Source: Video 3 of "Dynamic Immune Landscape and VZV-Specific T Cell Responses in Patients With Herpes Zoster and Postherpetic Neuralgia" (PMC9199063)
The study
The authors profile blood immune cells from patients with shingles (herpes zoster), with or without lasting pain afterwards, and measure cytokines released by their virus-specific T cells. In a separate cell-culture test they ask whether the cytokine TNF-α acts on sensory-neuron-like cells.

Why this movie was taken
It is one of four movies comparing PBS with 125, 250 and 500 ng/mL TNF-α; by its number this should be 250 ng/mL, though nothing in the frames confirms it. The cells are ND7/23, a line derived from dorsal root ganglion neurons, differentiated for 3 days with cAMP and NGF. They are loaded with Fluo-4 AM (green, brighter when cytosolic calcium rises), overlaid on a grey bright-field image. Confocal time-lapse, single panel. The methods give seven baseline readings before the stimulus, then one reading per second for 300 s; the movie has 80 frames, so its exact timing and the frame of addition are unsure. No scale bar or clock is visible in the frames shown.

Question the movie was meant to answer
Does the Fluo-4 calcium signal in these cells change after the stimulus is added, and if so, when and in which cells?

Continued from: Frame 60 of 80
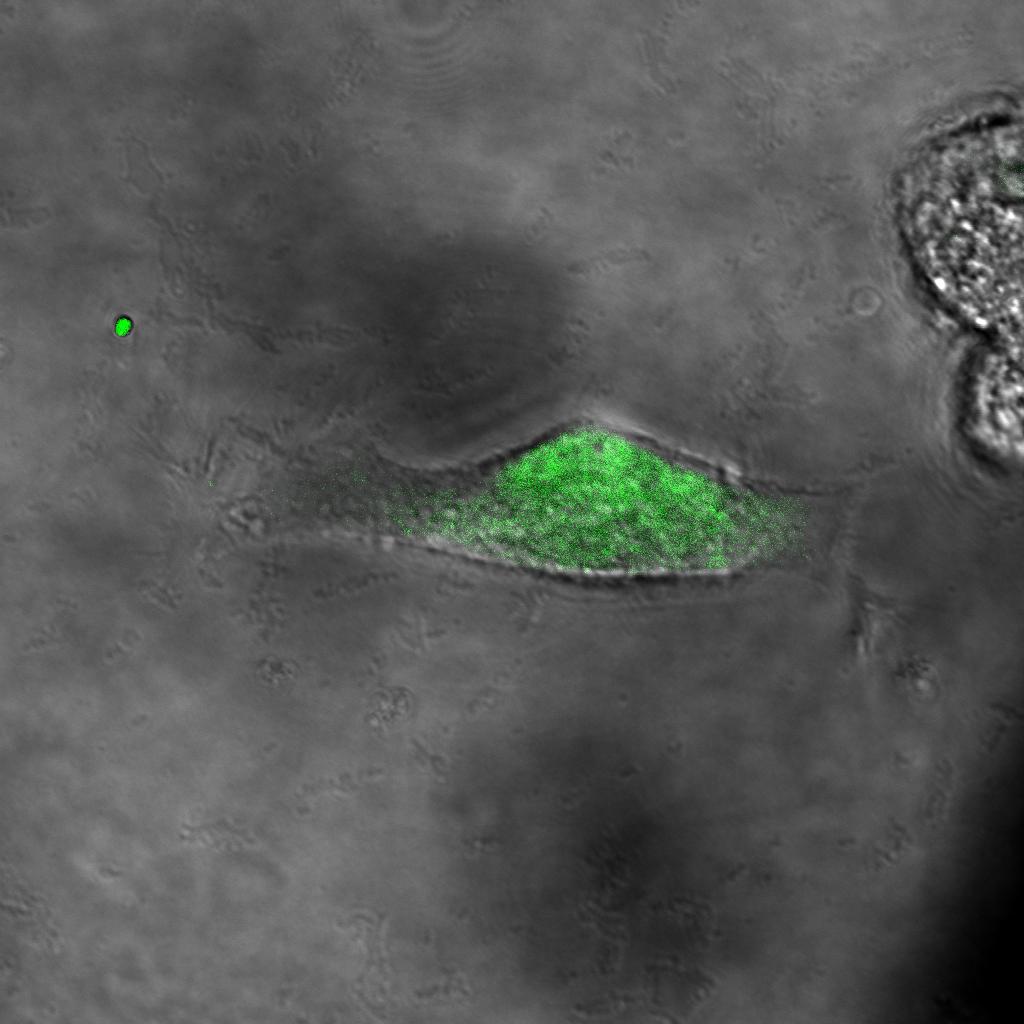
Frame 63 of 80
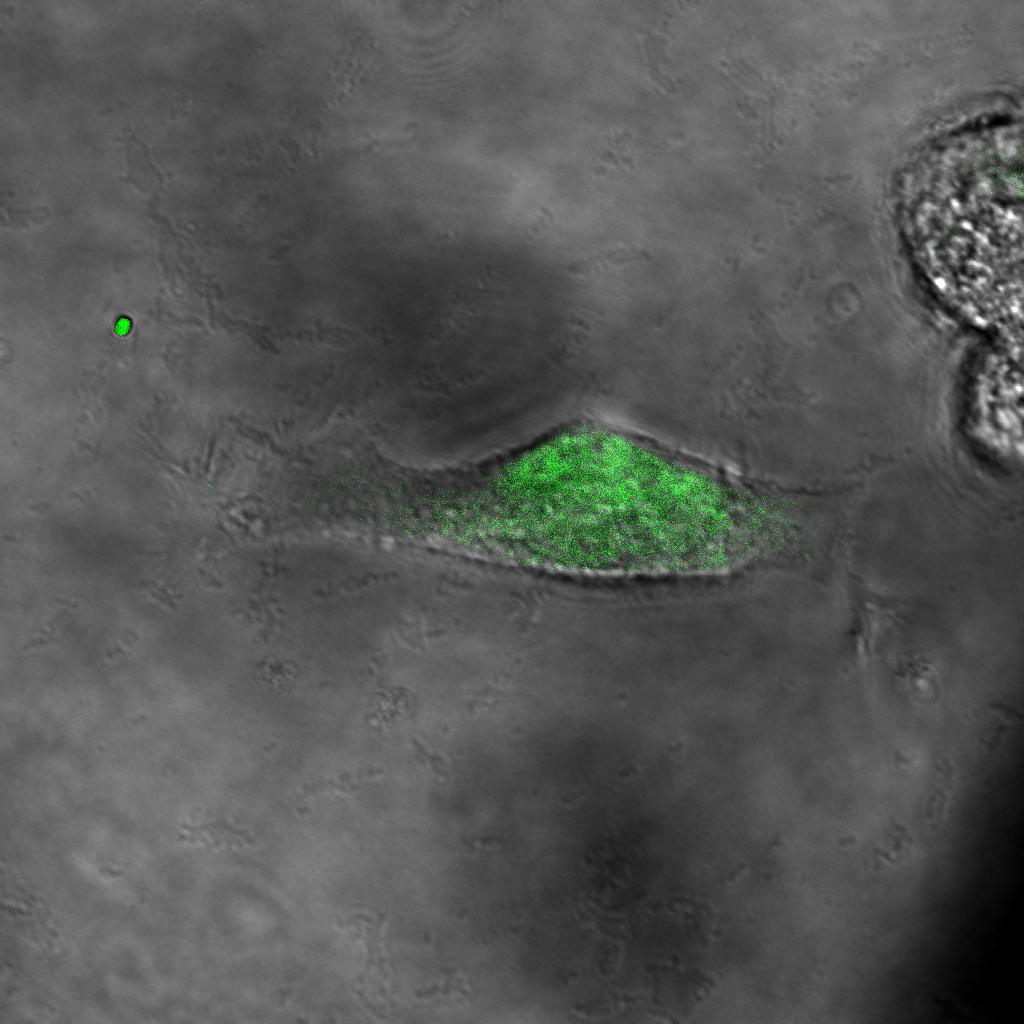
The bipolar ND7/23 cell continues its recovery, losing about another sixth of its soma signal in three frames, so clearance is pulling a little further ahead of entry or release. Fluo-4 thins in the granular cytoplasm and both processes. The probable nucleus is now patchier too, so the loss is no longer mainly cytoplasmic. Calcium leaving through the nuclear pores as the cytosol is cleared would produce this, and the nucleus has also dropped clear of the display limit. The gradual fall, without steps or new peaks, gives no sign of calcium oscillations at this sampling; bleaching may still add to it.

The upper rounded neighbour's Fluo-4 patch at the cut-off edge nearly doubles, although it still occupies little of the visible cytoplasm. Persistence and steady growth favour a developing calcium rise in that cell, with most of the response perhaps outside the view. A locally dye-filled compartment coming into focus remains possible. The lower neighbour stays dark.

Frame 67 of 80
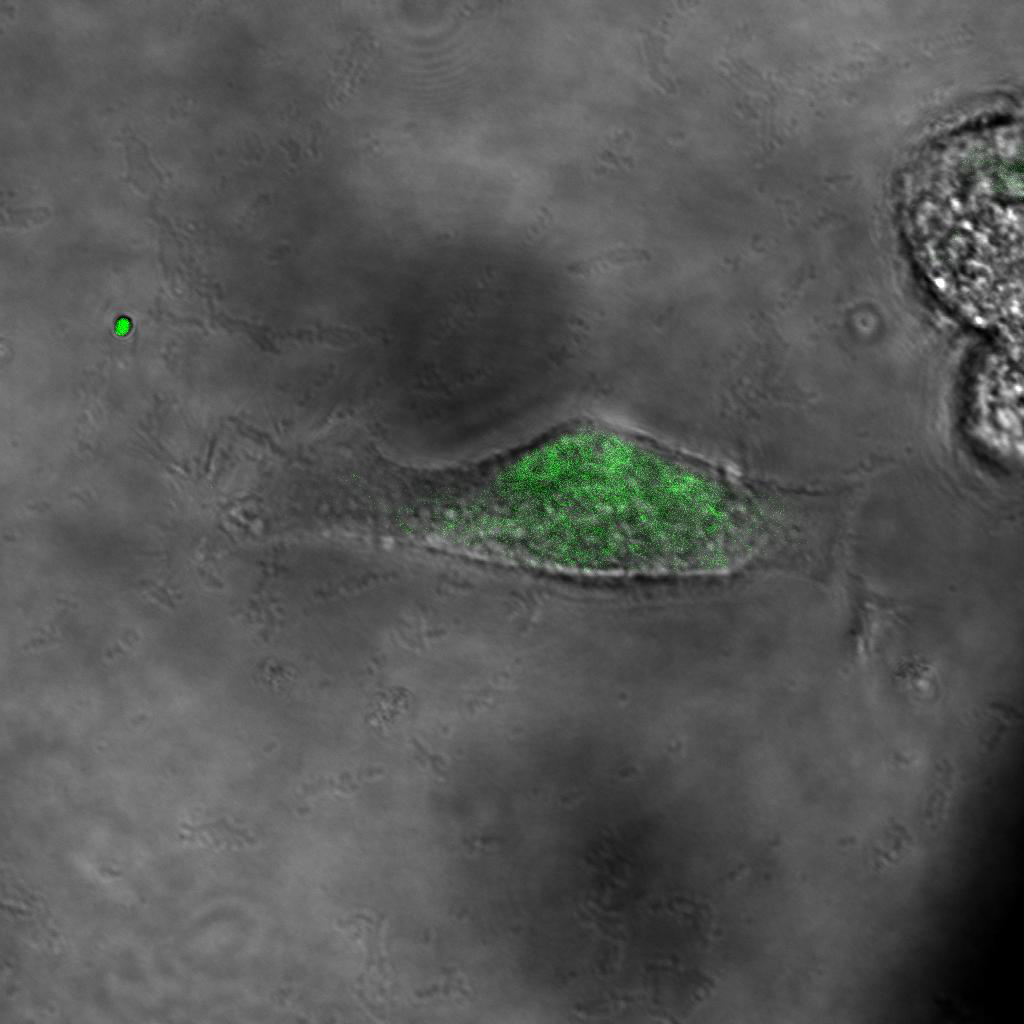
The bipolar ND7/23 cell is now clearing calcium clearly faster, so its remaining entry or store release is probably waning. Its soma loses about a third of its Fluo-4 in four frames, a faster pace than earlier in the recovery. The granular cytoplasm is now sparse enough for vesicles to show through, and the probable nucleus dims to a patchy haze. The outer parts of both processes drop almost below detection. Their high surface-to-volume ratio would help membrane pumps empty them early, but they also hold little dye, so the same proportional fall would hide them first. The soma remains above baseline, so recovery is incomplete, and bleaching may still contribute.

The upper rounded neighbour's patch keeps strengthening, by nearly half, and reaches slightly farther in from the cut-off edge, which continues to favour a weak, late calcium rise. Most of its visible cytoplasm stays dark, however, so a dye-filled compartment remains possible. The lower neighbour is unchanged.

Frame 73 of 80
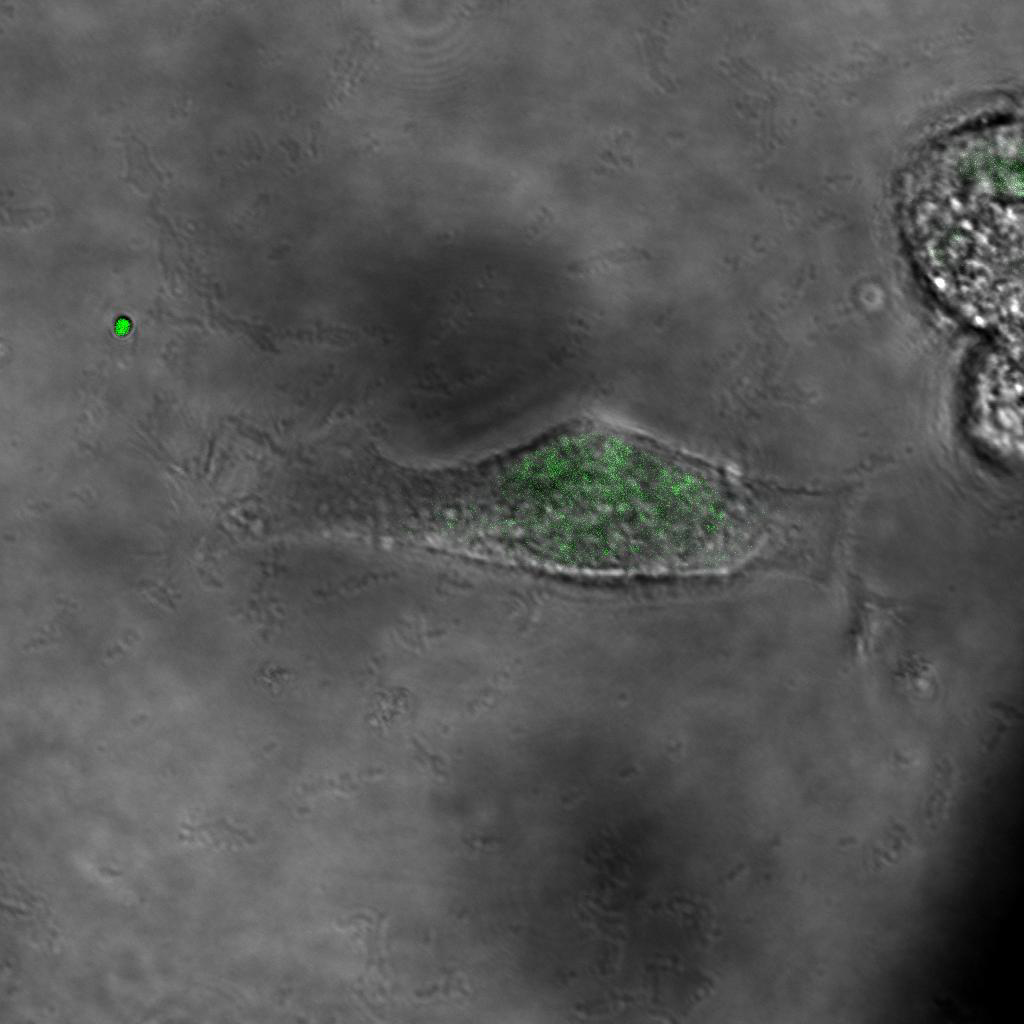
The bipolar ND7/23 cell continues to clear calcium while its upper rounded neighbour more convincingly gains some. In the bipolar cell, Fluo-4 falls steadily across the probable nucleus and granular cytoplasm, and both processes are now almost undetectable. The soma is still brighter than at baseline, so recovery is incomplete. Pumps and exchangers are probably restoring rest as the remaining entry or release wanes. Small bright spots stand out as the diffuse signal drops, perhaps dye held in organelles.

In the neighbour, the patch at the cut-off edge strengthens and sparse signal appears deeper in the granular cytoplasm, making the earlier description of this cell as unresponsive probably wrong. A weak, late rise could reflect slower receptor signalling or ATP from the other cell. However, a slow upward focal drift could also favour a tall, rounded cell over a flat one, although granules and edges change little. Bleaching alone cannot explain the opposite trends. The lower neighbour shows no clear rise.

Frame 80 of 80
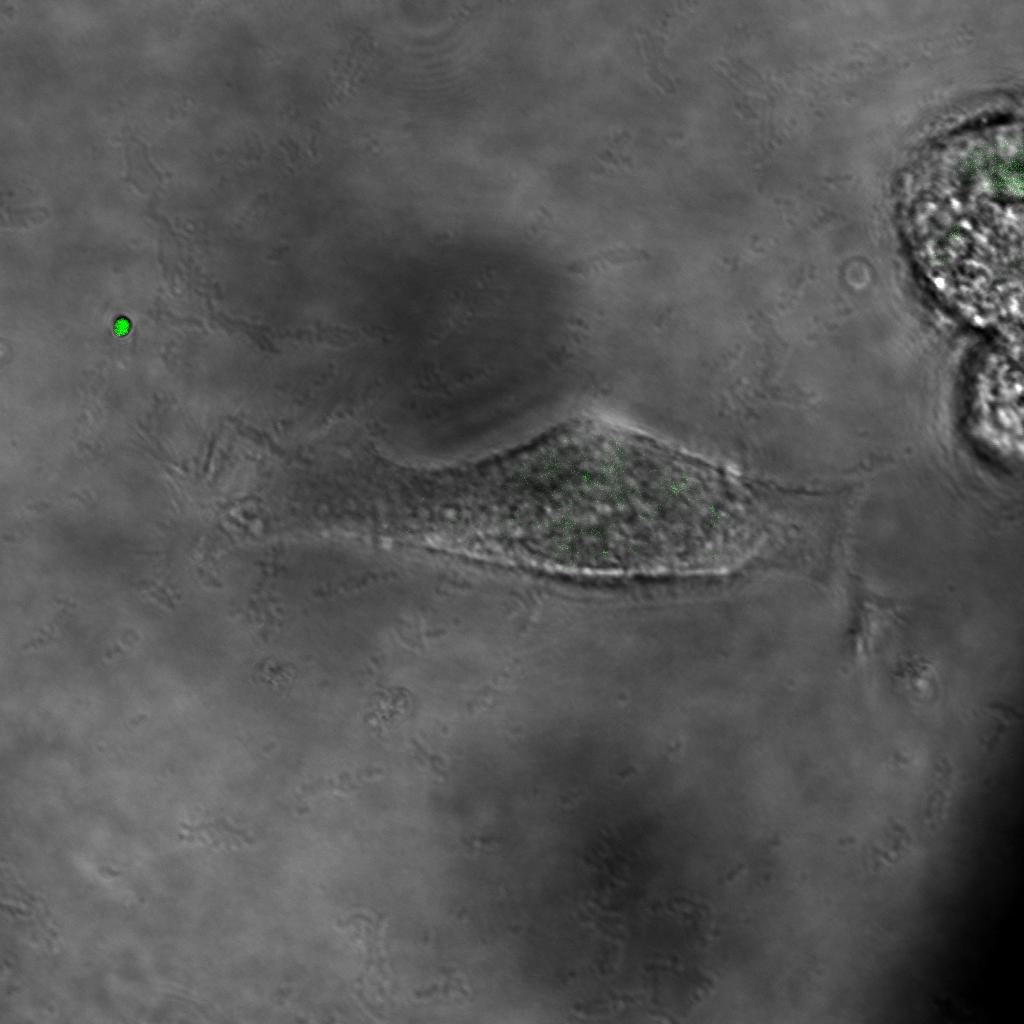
The bipolar ND7/23 cell brings its calcium back to about rest, so pumps and exchangers have probably cleared the load as entry or store release ended. Fluo-4 fades steadily through frame 75 and ends as sparse specks, dimmer than in the first frames and spread evenly over soma rather than concentrated over the probable nucleus. Ending below the start suggests that dye loss, bleaching or a slightly different focal plane adds to true recovery. Signal halves abruptly at frame 76, but the upper neighbour dims by about 40% in the same frame and regains it by frame 79, so much of that step is probably a detection or compression effect on faint signal, not sudden calcium clearance. The cell keeps its outline and attachments, which argues against lysis.

The upper neighbour keeps its patch and a little deeper signal but gains little more, so its late calcium rise remains weak and uncertain; the lower neighbour stays dark.

The movie therefore shows one clear, reversible response: it starts soon after the probable addition, is highest at frames 43 to 46, and is over now. A TNF-α effect fits, but one cell cannot exclude flow or spontaneous activity.

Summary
ND7/23 cells keep cytosolic calcium low by pumping it out or into the ER, so channel opening or store release raises Fluo-4 signal until clearance catches up. Times are in frames because seconds are uncertain. The bipolar cell rests through frame 7. At frame 8, streaks suggest liquid addition, and Fluo-4 doubles then mostly falls back, mainly a focal shift: the detached particle and debris on the dish change in the same frame. Calcium then climbs from about frame 10, becomes cell-wide by frame 23, and peaks at frames 43 to 46, about tenfold above baseline on this display. The probable nucleus is brightest, and the thin processes cross detection later, without a wave. The decline starts at frame 47, is fastest in absolute terms around frames 63 to 65, and reaches or passes below the starting level by frame 80. The abrupt drop at frame 76 is shared by the upper neighbour, so it is probably partly a detection effect. The cell stays attached without blebbing, consistent with recovery rather than lysis. Slow entry, store release, or both could drive this rise; the movie cannot separate them.

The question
Yes, Fluo-4 changes after the probable addition in one clearly visible cell. Frames 1–7 give a low baseline, frame 8 the optical jump, frames 10–46 the sustained rise, and frames 47–80 the recovery. The upper rounded neighbour shows only a weak, late signal, traceable from about frame 53 and clear by frame 73; the lower neighbour stays dark. The paper's other movies help only partly. A disturbance within a frame or two of frame 8 also appears in the PBS and 500 ng/mL movies, which supports addition after seven baseline frames. With PBS, two of three cells gain signal slowly, up to about threefold by frame 100 with no recovery, so some rise occurs without TNF-α. The large peaked transient is not seen there, but different displays and few cells prevent a firm comparison. The movie therefore does not prove that TNF-α is the cause.

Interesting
First, the bipolar cell makes one long transient that falls slowly, then faster. Entry or mitochondrial calcium return may prolong it, then stop. The shape is fairly certain; the mechanism is a guess. At 500 ng/mL several cells rise together, but only after a second disturbance at frame 25, well after the first. In one study of rat sensory neurons TNF-α sensitised channels but evoked no current by itself (PMC8048296), and Fluo-4 loading alone can provoke slow calcium spikes in other neurons (PMC2835761), so indirect causes deserve tests. Try calcium-free medium, ER-store depletion, heat-inactivated TNF-α and a genetically encoded sensor.

Second, the upper neighbour gains signal while the bipolar cell recovers. Different receptor levels or ATP passed between cells could explain this. Debris on the dish keeps its appearance over those frames, so large focal drift is unlikely, but confidence stays low because the cell is cut off. Test with a wider field, z-stacks, and ATP-receptor blockers or apyrase.

Third, the detached particle brightens slowly before and after the addition, vanishes at frame 8, and levels off near frame 36. Its dark outline shrinks as it brightens, so it probably reports slow focal drift or settling more than calcium. Some of the bipolar cell's early rise may share that drift, but its later fall does not, because the particle and debris then change little. Test with a second, calcium-insensitive dye.

